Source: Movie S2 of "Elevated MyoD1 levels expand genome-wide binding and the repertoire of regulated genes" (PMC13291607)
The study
The authors use doxycycline (dox) to raise the level of the transcription factor MyoD1 in mouse C2C12 myoblasts, which can fuse into multinucleated myotubes after serum withdrawal. They examine gene regulation and cell behaviour, and also test individual cell-adhesion genes.

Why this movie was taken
It tests what expressing one adhesion gene at a time does to differentiating cultures. Five lines each carry a dox-inducible gene, in rows from top to bottom: Cadm4, Cdh15, Cdh23, Itga3, Mcam. Left column: +Dox (gene induced from the onset of differentiation); right column: No Dox control. All are at 216 h of differentiation. Imaging is 10x phase contrast with no fluorescent marker; colour tints report nothing. Playback is labelled real time; no clock is printed and the frame interval is not given. Scale bar (bottom right panel) 200 µm.

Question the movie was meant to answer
Is there any spontaneous movement in these cultures, where, and does it differ between +Dox and No Dox or between the five lines?

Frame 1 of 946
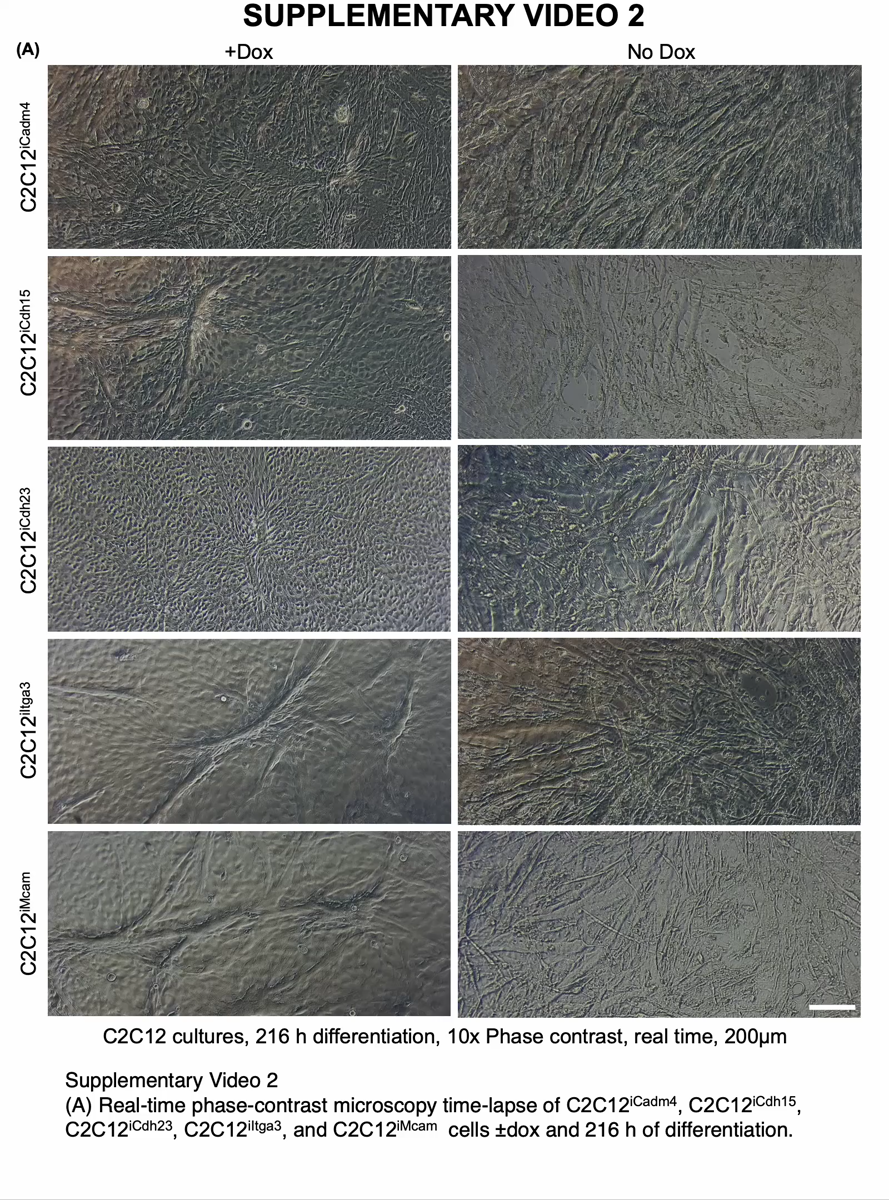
C2C12 myoblasts are mononucleated muscle precursors. When serum is withdrawn they leave the cell cycle, align, adhere and fuse into myotubes, which can build sarcomeres and couple membrane excitation to calcium release. Mature C2C12 myotubes can twitch without stimulation, and real-time filming suits such fast events, whereas migration and fusion are too slow to expect here. Each line induces one surface protein: Cadm4 (immunoglobulin superfamily), Cdh15 (M-cadherin), Cdh23 (an atypical cadherin), Itga3 (a laminin-binding integrin subunit) or Mcam (CD146). The test is whether any one of them changes how the culture is built, and whether it moves.

At 216 h the two conditions already differ in architecture. Without dox, the cultures are rich in long, partly aligned, myotube-like fibres, although nuclei cannot be counted at this magnification to confirm fusion. With dox, much of each field is a confluent sheet of short or polygonal cells, clearest in Cdh23, where elongated cells radiate from one focus. Cadm4 keeps more spindle-shaped cells, Cdh15 cells converge on a raised ridge, and Itga3 and Mcam sheets are crossed by thick branching cords. These foci and cords probably gather tension through strengthened adhesion, but overgrowth of unfused cells could look similar. One frame cannot show contraction, so whether either architecture twitches remains open.

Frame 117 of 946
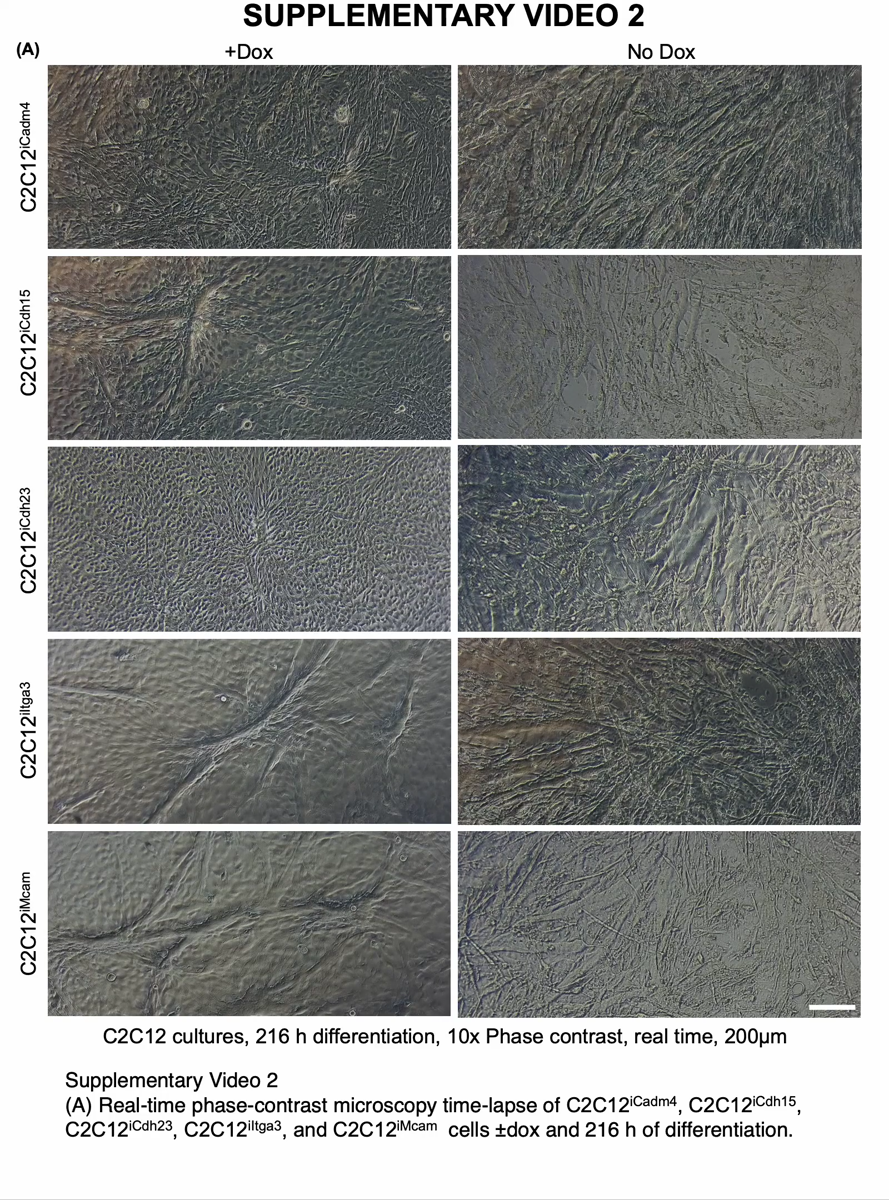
All five +Dox cultures contract spontaneously, each at its own focus, ridge or cord, while the No Dox fields stay still. The main Cadm4 focus and the Cdh15 ridge each shorten three times, the Itga3 cord about six times, three parts of the Mcam cord three or four times each, and the Cdh23 focus once. Cells at the Cadm4 focus shift about 10 µm; elsewhere the shift is about 3-6 µm. Each pull peaks within a few frames and recoils to the starting position.

Such speed and full recoil fit twitching myotubes: membrane firing probably releases calcium, and sarcomeres shorten. Non-muscle actomyosin usually remodels sheets over minutes, and a knock to the dish would shift whole fields, whereas the sheet away from these sites stays put. Some cells inside the short-celled +Dox sheets are therefore probably mature, excitable muscle. The long No Dox fibres look more like myotubes, yet none visibly shortens.

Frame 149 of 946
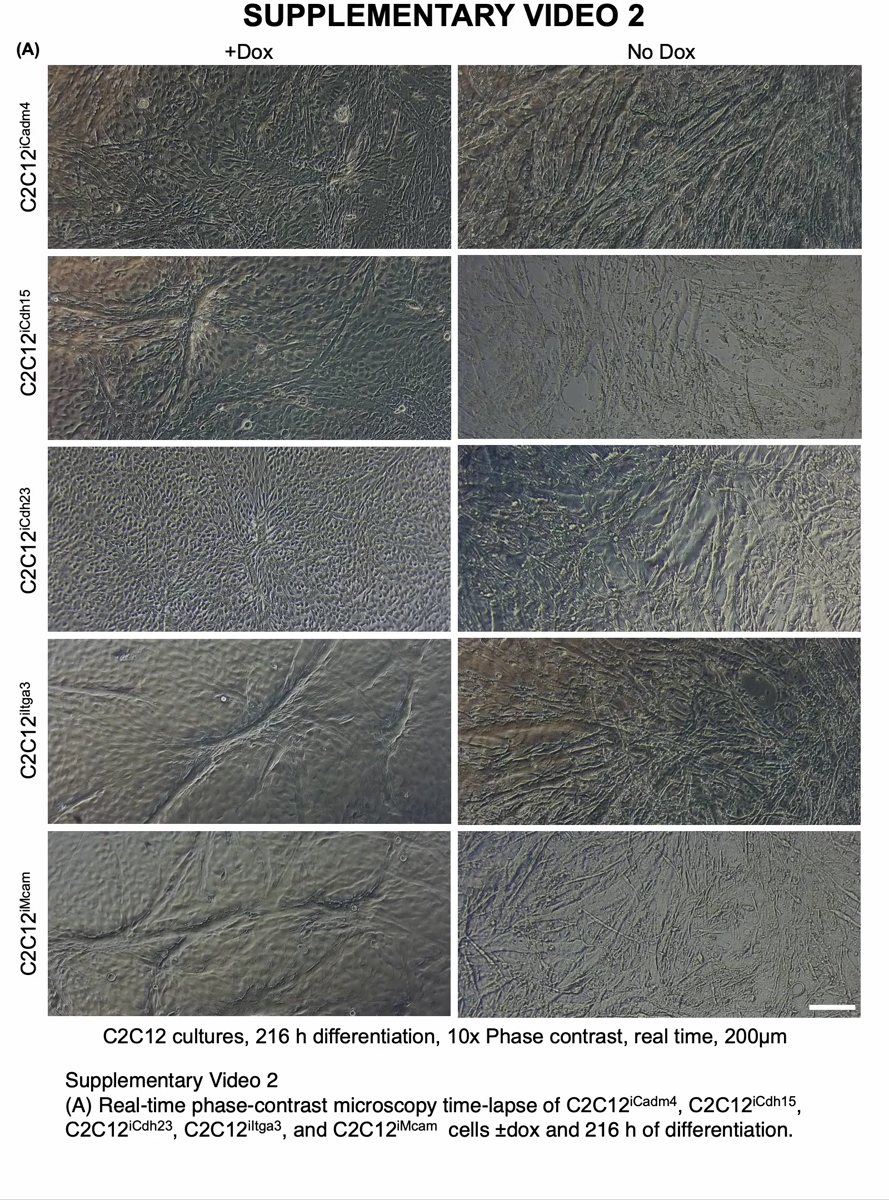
The +Dox contractions continue as brief, separate pulls, with one each at the main Cadm4 focus, the Cdh15 ridge, the Itga3 cord and three parts of the Mcam cord. A second Cdh15 site, far from the ridge, is also shortened by the end. The Cdh23 focus rests throughout, so the lines do not beat at one common rate.

The Itga3 pull is very local. Cells along the cord shift about 3 µm and return, but the rounded cell beside it, the neighbouring strand and the sheet between them do not measurably move. The force is probably carried along the cord to its ends and into the dish through matrix adhesions, rather than across the sheet. The rounded cell may also be only loosely attached. The No Dox fibres show no pull and recoil.

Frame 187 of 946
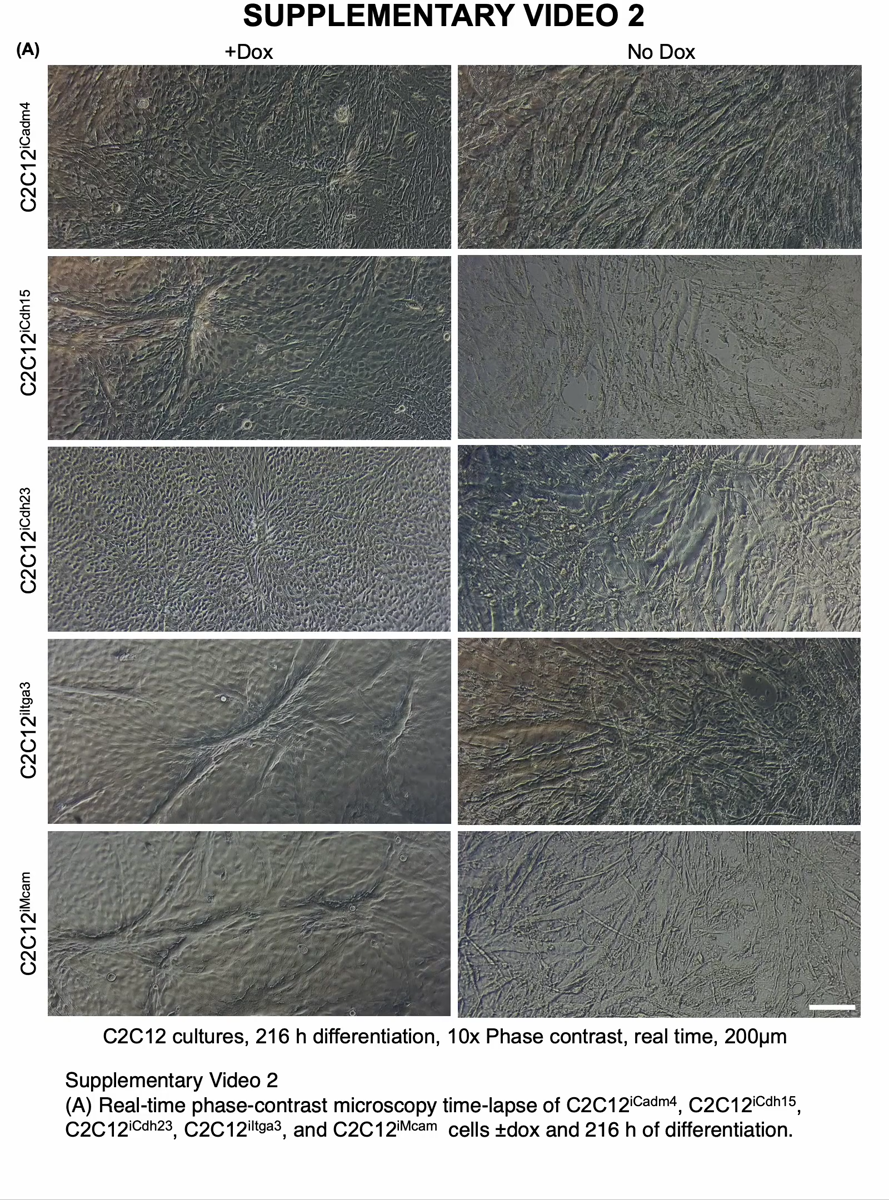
The Cdh23 focus contracts once, and the geometry shows where its muscle lies. Cells on two opposite sides are drawn 3-4 µm toward the centre at the same moment, while cells on the other two flanks do not move. The radial pattern of cells therefore hides a contractile bundle running along one axis, about half a millimetre long. The two halves move in lockstep, so they are probably one long myotube, or several that are electrically coupled. In rat myotube cultures, nearby myotubes can fire nearly together and appear interconnected (PMC5095645).

The main Cadm4 focus and Itga3 cord also contract once, the Cdh15 ridge twice and parts of the Mcam cord once or twice. The No Dox fibres hold still. Twitching thus occurs with every induced gene but at different rates.

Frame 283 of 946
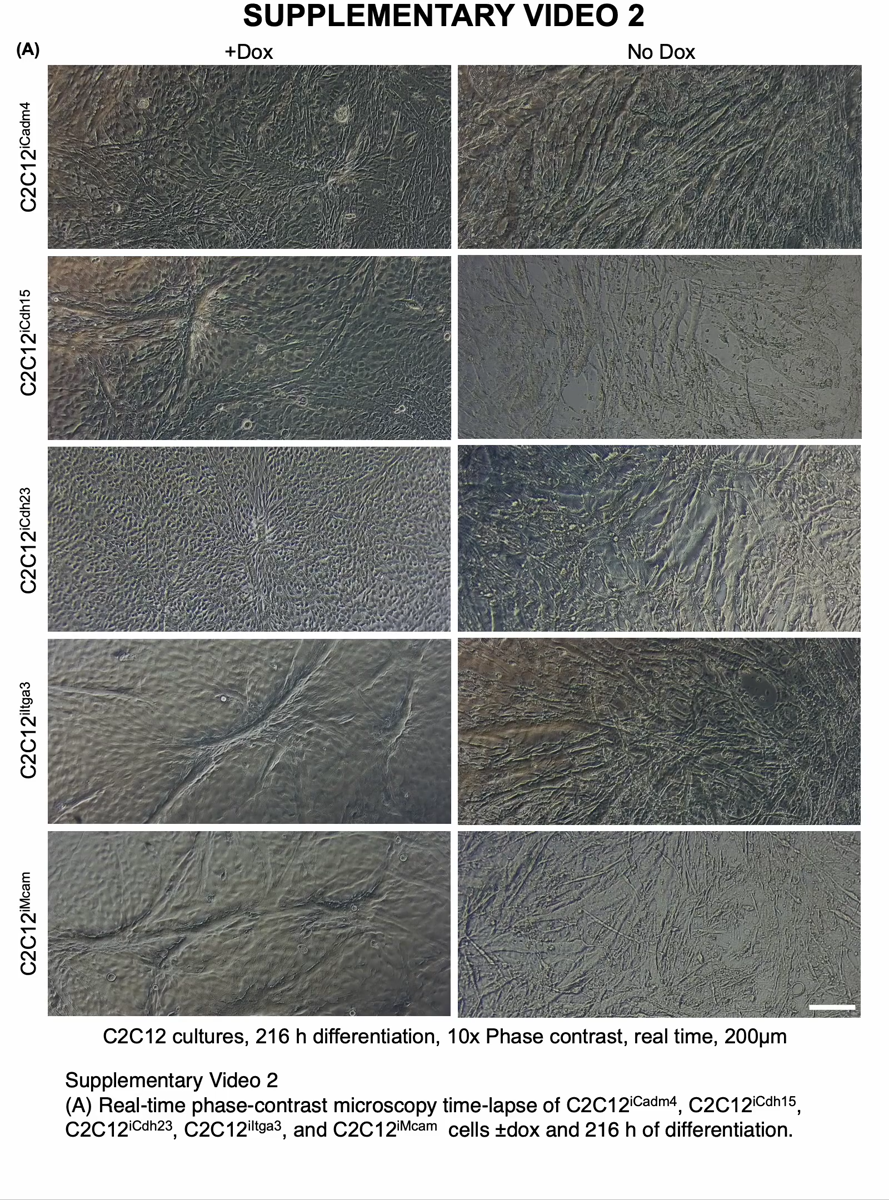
The +Dox cultures keep twitching through this longer stretch, and each Cadm4 site keeps its own rhythm. The main Cadm4 focus contracts four times while two smaller sites elsewhere in the sheet contract once and twice. These sites are probably separate excitable units, not one electrically joined sheet. A patch a short way from the main focus always moves with it, so one unit can reach across several cell widths.

The Itga3 cord gives one full pull and then weaker ones, perhaps because fewer of its myotubes fire each time or because calcium stores have not refilled. The Cdh15 ridge contracts twice, the Cdh23 focus once and parts of the Mcam cord two or three times. No No Dox fibre shortens and recoils. Spontaneous excitation, not just contractile machinery, therefore separates the conditions visibly.

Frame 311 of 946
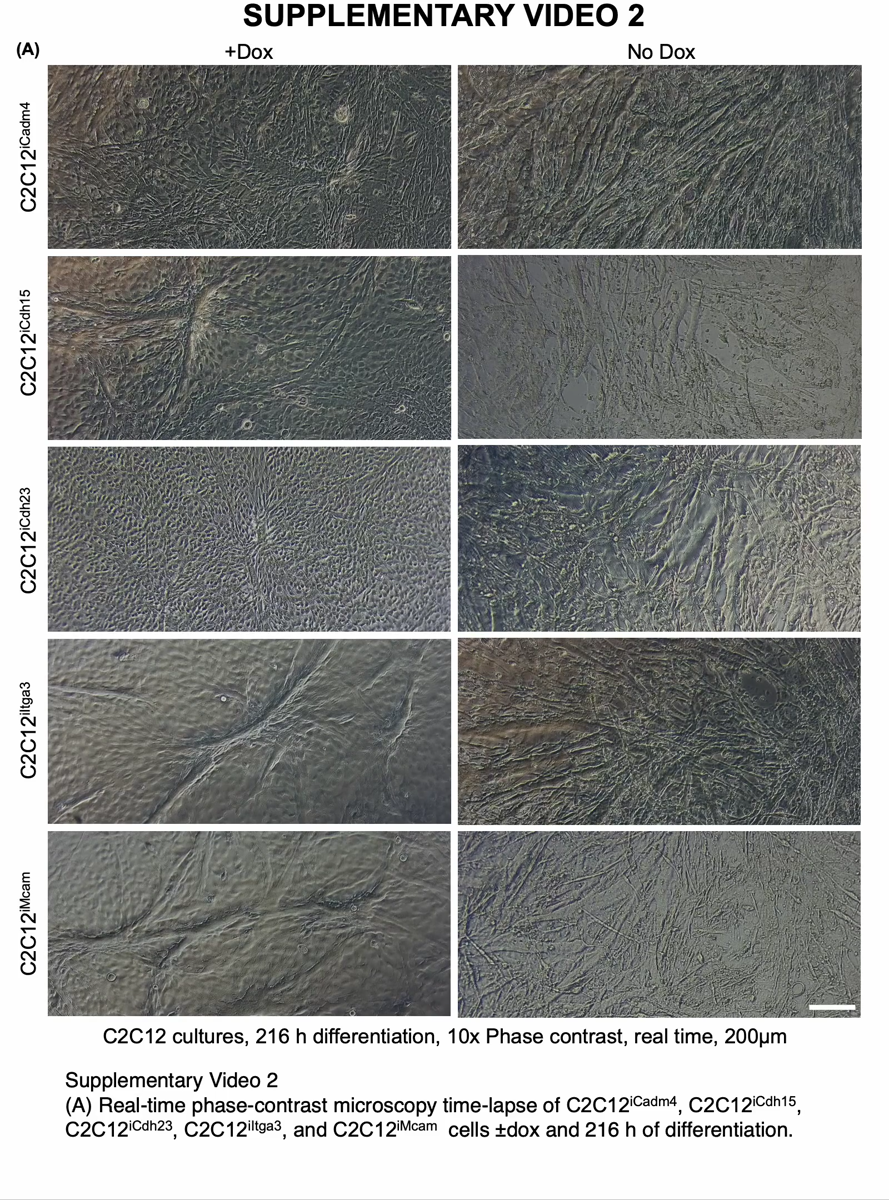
The main Cadm4 focus and the Cdh23 focus, both shortened when this interval began, relax to their resting positions within about 10 frames. Relaxation follows a different course from shortening: the pull is nearly complete within a few frames, then the tissue eases back. This probably reflects calcium being pumped back into the sarcoplasmic reticulum while the stretched surroundings restore the length.

Meanwhile the Cdh15 ridge and the thickened end of the Mcam cord each contract once, and the Itga3 cord gives two weak pulls. The complete return argues against slow tightening or cells losing their grip, either of which would leave a lasting shift. The No Dox fibres remain in place, with neither a pull nor a recoil.

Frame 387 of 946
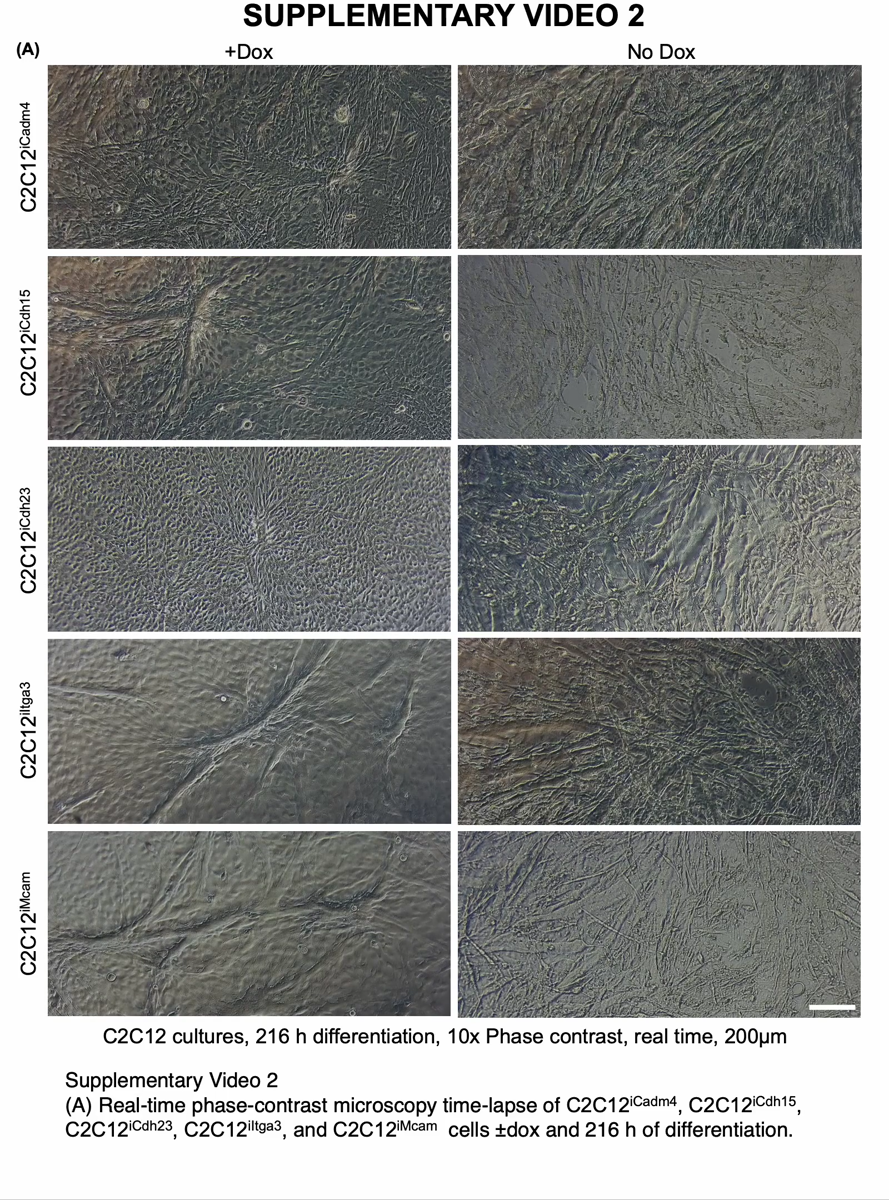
Spontaneous contraction continues in all five +Dox lines, and the Itga3 cord regains its strength, giving four pulls that grow back toward full size. The earlier weak pulls were therefore not lasting damage or detachment; more probably, a changing number of myotubes takes part in each beat. The cord's two ends move toward each other almost in step, as expected if the contraction spreads along a connected bundle.

The main Cadm4 focus and the Cdh23 focus contract once each, the Cdh15 ridge twice, and parts of the Mcam cord two or three times. Another small Cadm4 site, not yet seen to fire since the first interval, contracts once. The No Dox fibres show no comparable movement. The difference is not one of frequency alone, since no No Dox field has yet produced one local twitch.

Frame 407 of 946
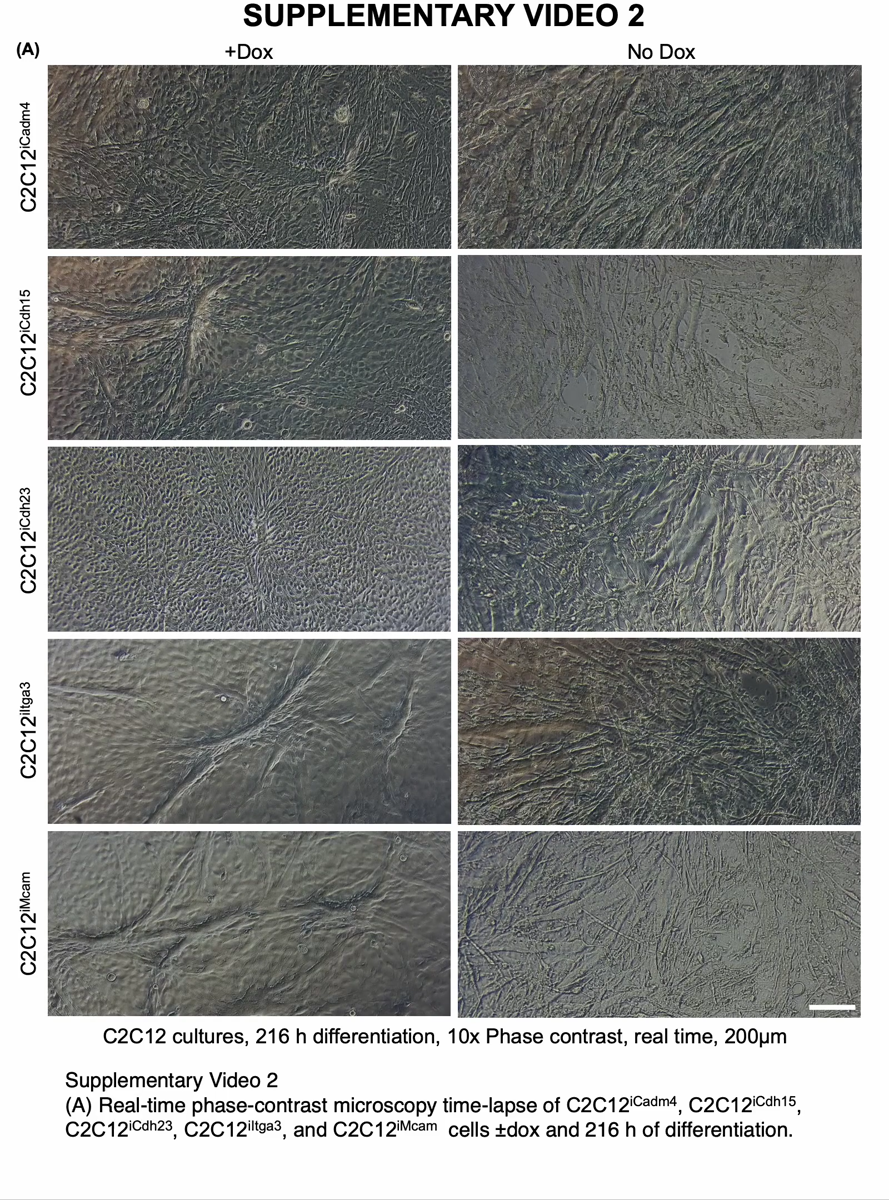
The main Cadm4 focus, the Cdh15 ridge, and the thickened and opposite ends of the Mcam cord all start contracting within this short interval. The Cadm4, Cdh15 and Mcam cells are in separate cultures and cannot signal to one another, so their agreement is chance among independent rhythms. A shared jolt is unlikely too: the Cdh23 focus stays at rest, the Itga3 cord starts no new pull, and no No Dox field moves with them.

The short, polygonal cells making up most of the +Dox sheets do not visibly shorten themselves. Motion starts along the elongated cells at the focus, ridge and cord. Most sheet cells are probably unfused, with a minority of myotubes doing the work. Staining for myosin heavy chain would test that.

